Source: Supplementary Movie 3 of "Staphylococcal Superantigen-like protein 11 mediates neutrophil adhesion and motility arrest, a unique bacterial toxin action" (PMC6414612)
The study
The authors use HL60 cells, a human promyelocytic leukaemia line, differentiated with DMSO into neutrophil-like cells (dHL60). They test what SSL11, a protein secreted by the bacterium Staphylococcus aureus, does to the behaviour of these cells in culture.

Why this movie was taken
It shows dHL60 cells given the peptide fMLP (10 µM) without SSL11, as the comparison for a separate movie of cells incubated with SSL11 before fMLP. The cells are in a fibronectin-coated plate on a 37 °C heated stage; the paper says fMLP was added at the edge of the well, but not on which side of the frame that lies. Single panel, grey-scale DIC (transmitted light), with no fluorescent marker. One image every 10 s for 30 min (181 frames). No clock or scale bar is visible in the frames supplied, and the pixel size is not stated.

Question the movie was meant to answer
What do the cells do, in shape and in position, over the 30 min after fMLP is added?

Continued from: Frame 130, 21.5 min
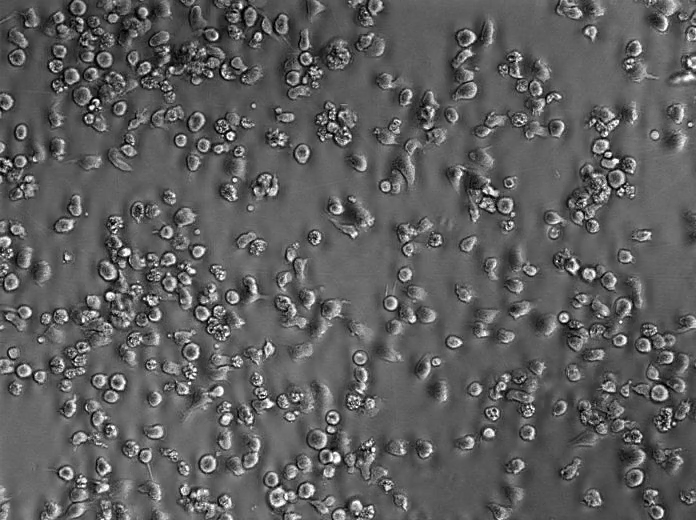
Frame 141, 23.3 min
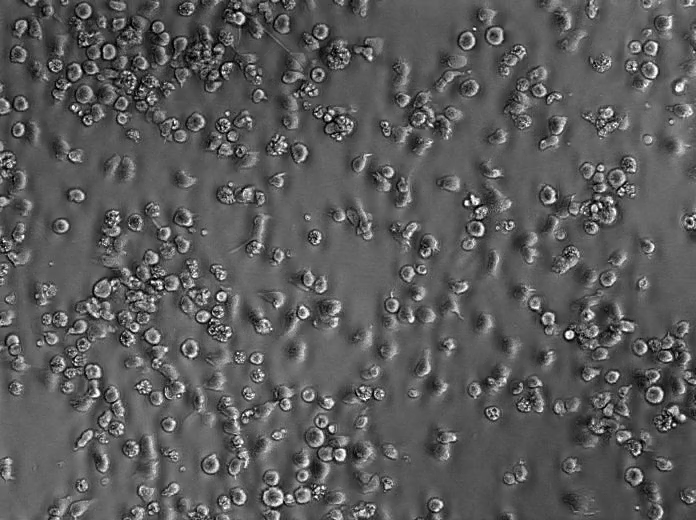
The dHL60 cells still remodel vigorously 23 min into the recording, so motility has not visibly shut down, although formyl peptide receptors are known to desensitize after binding their agonist (PMC3610682). Below the left-hand crowd, flattened cells change outline and neighbours within tens of seconds, while a granular rosette, a large round cell and a lone granular cell among them hold their places. This contrast argues against drift carrying all cells equally and fits active remodelling by the adherent cells.

Higher up, a flattened cell reaches another granular cell by about 22.2 min and, still touching it, lengthens into a strip by 23.3 min. Actin extension against a held contact probably does this; the granular cell scarcely shifts. In the lower left, the teardrop cell leaves its place and moves one to two diameters toward the lower left as its thread shortens, until the thread is gone by about 22.0 min, so the attachment was brief. In the upper centre, a straight tether already present at 21.5 min is clear over several diameters by 22.7 min, probably membrane held between unreleased adhesions or a strand on the substrate.

The upper-right clump loses its smooth cells and leaves mainly granular ones, again showing temporary contact. The lower-left lean of the field continues, about three times as frequent as the opposite course.

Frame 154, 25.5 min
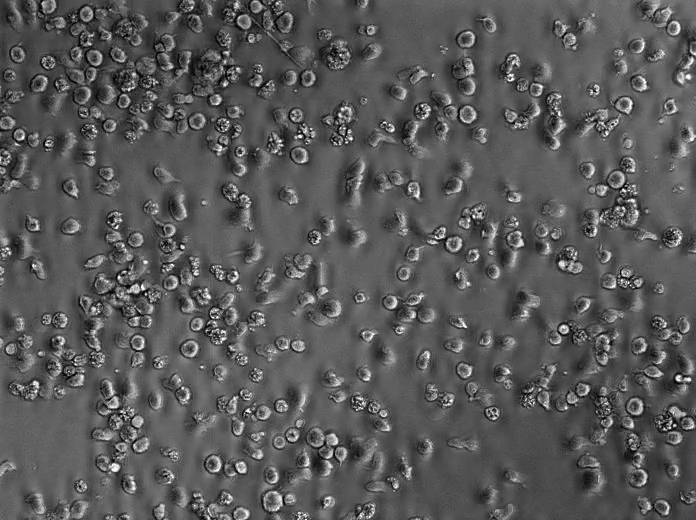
Granular, probably blebbing or dying dHL60 cells now travel as a unit, which points to passive transport. At the right edge, a cluster of several lobes moves steadily toward the lower left with no visible lamella, covering four to five cell diameters and slowing after about 24.8 min. A large granular rosette enters behind it on a similar course, and a big round cell farther down creeps about one diameter the same way. A free speck near them drifts downward and to the left as well, so flow is probably carrying the cluster. A compact granular cell to their left and a refractile one beside the lower-right clump stay fixed, so grip must differ between cells.

Smooth cells pack into a sheet beside that clump by 24.0 min, then largely leave it. Nearby, a small cell puts out a rightward process by 24.8 min and flattens into a strip shifted that way, opposite to the leftward drift, which fits active actin protrusion.

The upper-centre tether persists, so it is either held by durable adhesions or an extracellular strand rather than briefly stretched membrane.

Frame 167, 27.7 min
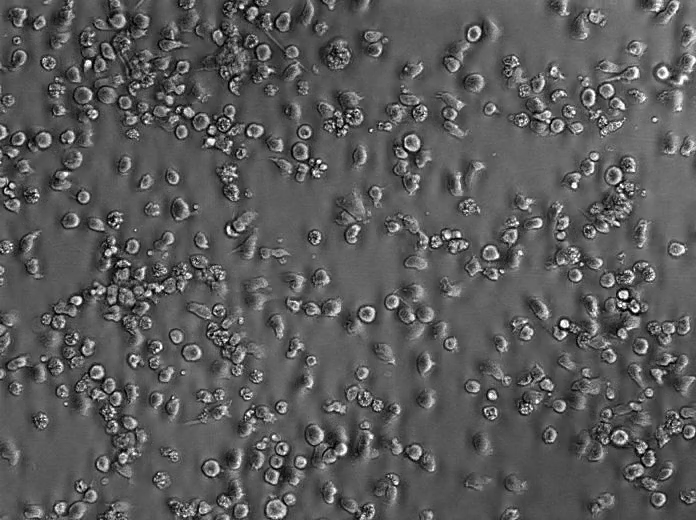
Granular and smooth dHL60 cells again share the lower-left course, at different times and speeds, so the late bias is not peculiar to healthy crawling cells. Right of centre, one large round cell moves down-left for the whole interval, covering five to six diameters, about 25–30 µm/min if 10–12 µm wide. Another holds still until 26.2 min, covers about three diameters by 27.0 min and stops, while the granular cell beside it never moves. A lone granular cell leaves the upper-right clump and travels four or more diameters in the last minute, with no visible lamella. The large rosette near the right edge reaches a small clump by about 26.7 min and goes no farther, probably caught by adhesion.

Weak drift acting on changing grip fits this mixture, though gradient-biased crawling remains possible for the smooth cells.

Near the centre, flattened cells gather into a spiky, spread group by 27.7 min, probably actin-driven protrusion on fibronectin. Adherent cells therefore still remodel near the end.

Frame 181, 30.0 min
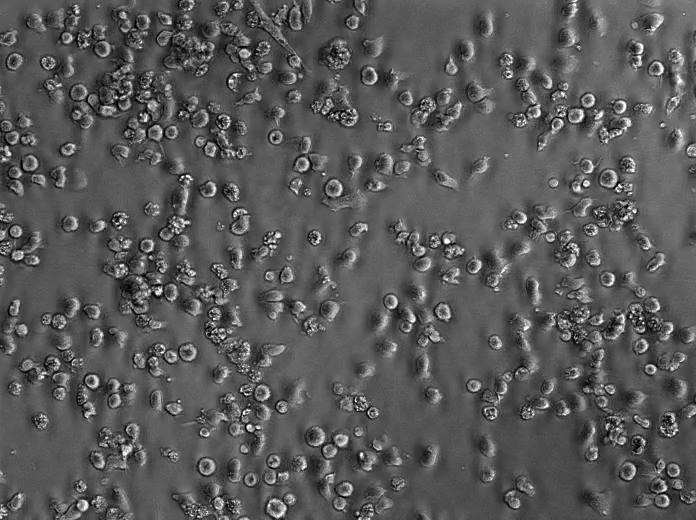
The dHL60 cells end the recording still remodelling, and still displaced mainly toward the lower left: over this interval nearly half of the clear steps across the field go that way and about one in nine the opposite way. Right of centre, a large bright-rimmed cell barely shifts until 28.5 min, then covers about five diameters on this course by 30.0 min, roughly 35–40 µm/min if 10–12 µm wide. Another goes about four diameters that way and halts by 29.7 min. A four-lobed granular group and several round cells keep their places. Free specks also drift to the lower left, so flow acting on uneven grip is the simplest explanation for the round movers, though crawling may add to it.

Of two flattened cells alone in open space, one draws out a tail by 29.7 min with its body pointing up and right, against that course, then shortens. Actin protrusion and myosin contraction probably drive this.

In the upper centre, a flattened cell apparently stretches along the old tether by 29.2 min, which favours a durable strand over transient membrane. The spiky central group had dispersed by 28.5 min. Without SSL11, the movie shows sustained shape change and uneven displacement, but does not establish chemotaxis.

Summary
In neutrophils, fMLP receptors drive Arp2/3-dependent protrusion through Gi, PI3K and Rac, while myosin II contracts the rear and integrins grip fibronectin. At 0.0 min the dHL60 cells are already mixed: round, flattened or polarized, and granular (probably blebbing or dying). Shape change and displacement are under way in the first minutes, so their onset cannot be tied to fMLP. Cells start and stop individually. Flattened cells fan out and retract, sometimes almost in place (12.3–12.8 min), and draw out tails, probably through slow adhesion release. Displacement has a field-wide lean: in every interval and every part of the field, 40–56% of clear steps go toward the lower left and 5–14% the opposite way. Round smooth cells show it most, one covering about eight diameters by 7.7 min, but granular cells share it (14.8–16.2, 23.3–27.7 min). Free specks drift the same way almost without exception (for example 17.8–19.7 min), so a weak current acting on uneven grip is the likely main cause. Files and clusters form and dissolve, as at mid-right between 10.8 and 14.8 min. Shape change continues to 30.0 min without visible shutdown.

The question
The movie answers this partly. Shape change is clear: cells protrude, lengthen, grow tails and round up throughout, for example at 12.3–12.8, 17.2 and 28.5–29.7 min, yet round, flattened and granular forms coexist from first frame to last. Positions change extensively but unevenly: some cells travel several diameters toward the lower left, others stay put, and groups reshuffle without the population gathering in one region (compare 0.0, 13.7 and 30.0 min). This lean should not be read as chemotaxis. The study's recording without fMLP shows an even stronger drift, downward and then to the lower left, of mostly round cells, although that recording starts with cells still settling and in different focus. Displacement alone therefore does not measure fMLP-induced motility; spreading, tails and moves against the drift are better evidence of activity. With SSL11 before fMLP, far fewer cells shift between frames (about 4–7% against 27–29% here), but stronger attachment would reduce both crawling and drift. Without a known source side or a pre-fMLP baseline of the same cells, directed migration is not established.

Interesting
1. Free specks, granular cells and smooth round cells share one course. Speck tracks make weak flow, perhaps convection over the heated stage, the best explanation; I am confident of the shared course and fairly confident of flow, but not of its source. Some crawling may be hidden beneath it. Test: add inert beads, subtract their motion from each cell's, use a sealed chamber, and compare uniform fMLP or vehicle.

2. Contacts around granular clumps are reversible: the mid-right clump packs by 10.8 min and loosens by 14.8 min; a left-hand rosette opens by 20.0 min and granular cells there compact again by 21.5 min. This could be temporary adhesion, cells drifting into obstacles, or short-range signalling, as in swarming. Turnover is clear; attraction is a guess. Test: track arrivals against drift-corrected encounters, with β2-integrin or LTB4-receptor blockade.

3. A straight upper-centre tether can be followed in one place from about 19 min to the end, and a cell apparently stretches along it by 29.2 min. It may be durable membrane, the process of a spread cell, or an extracellular strand used as a track. Confidence in its persistence is good, in its nature low. Test: membrane and DNA dyes, then DNase.

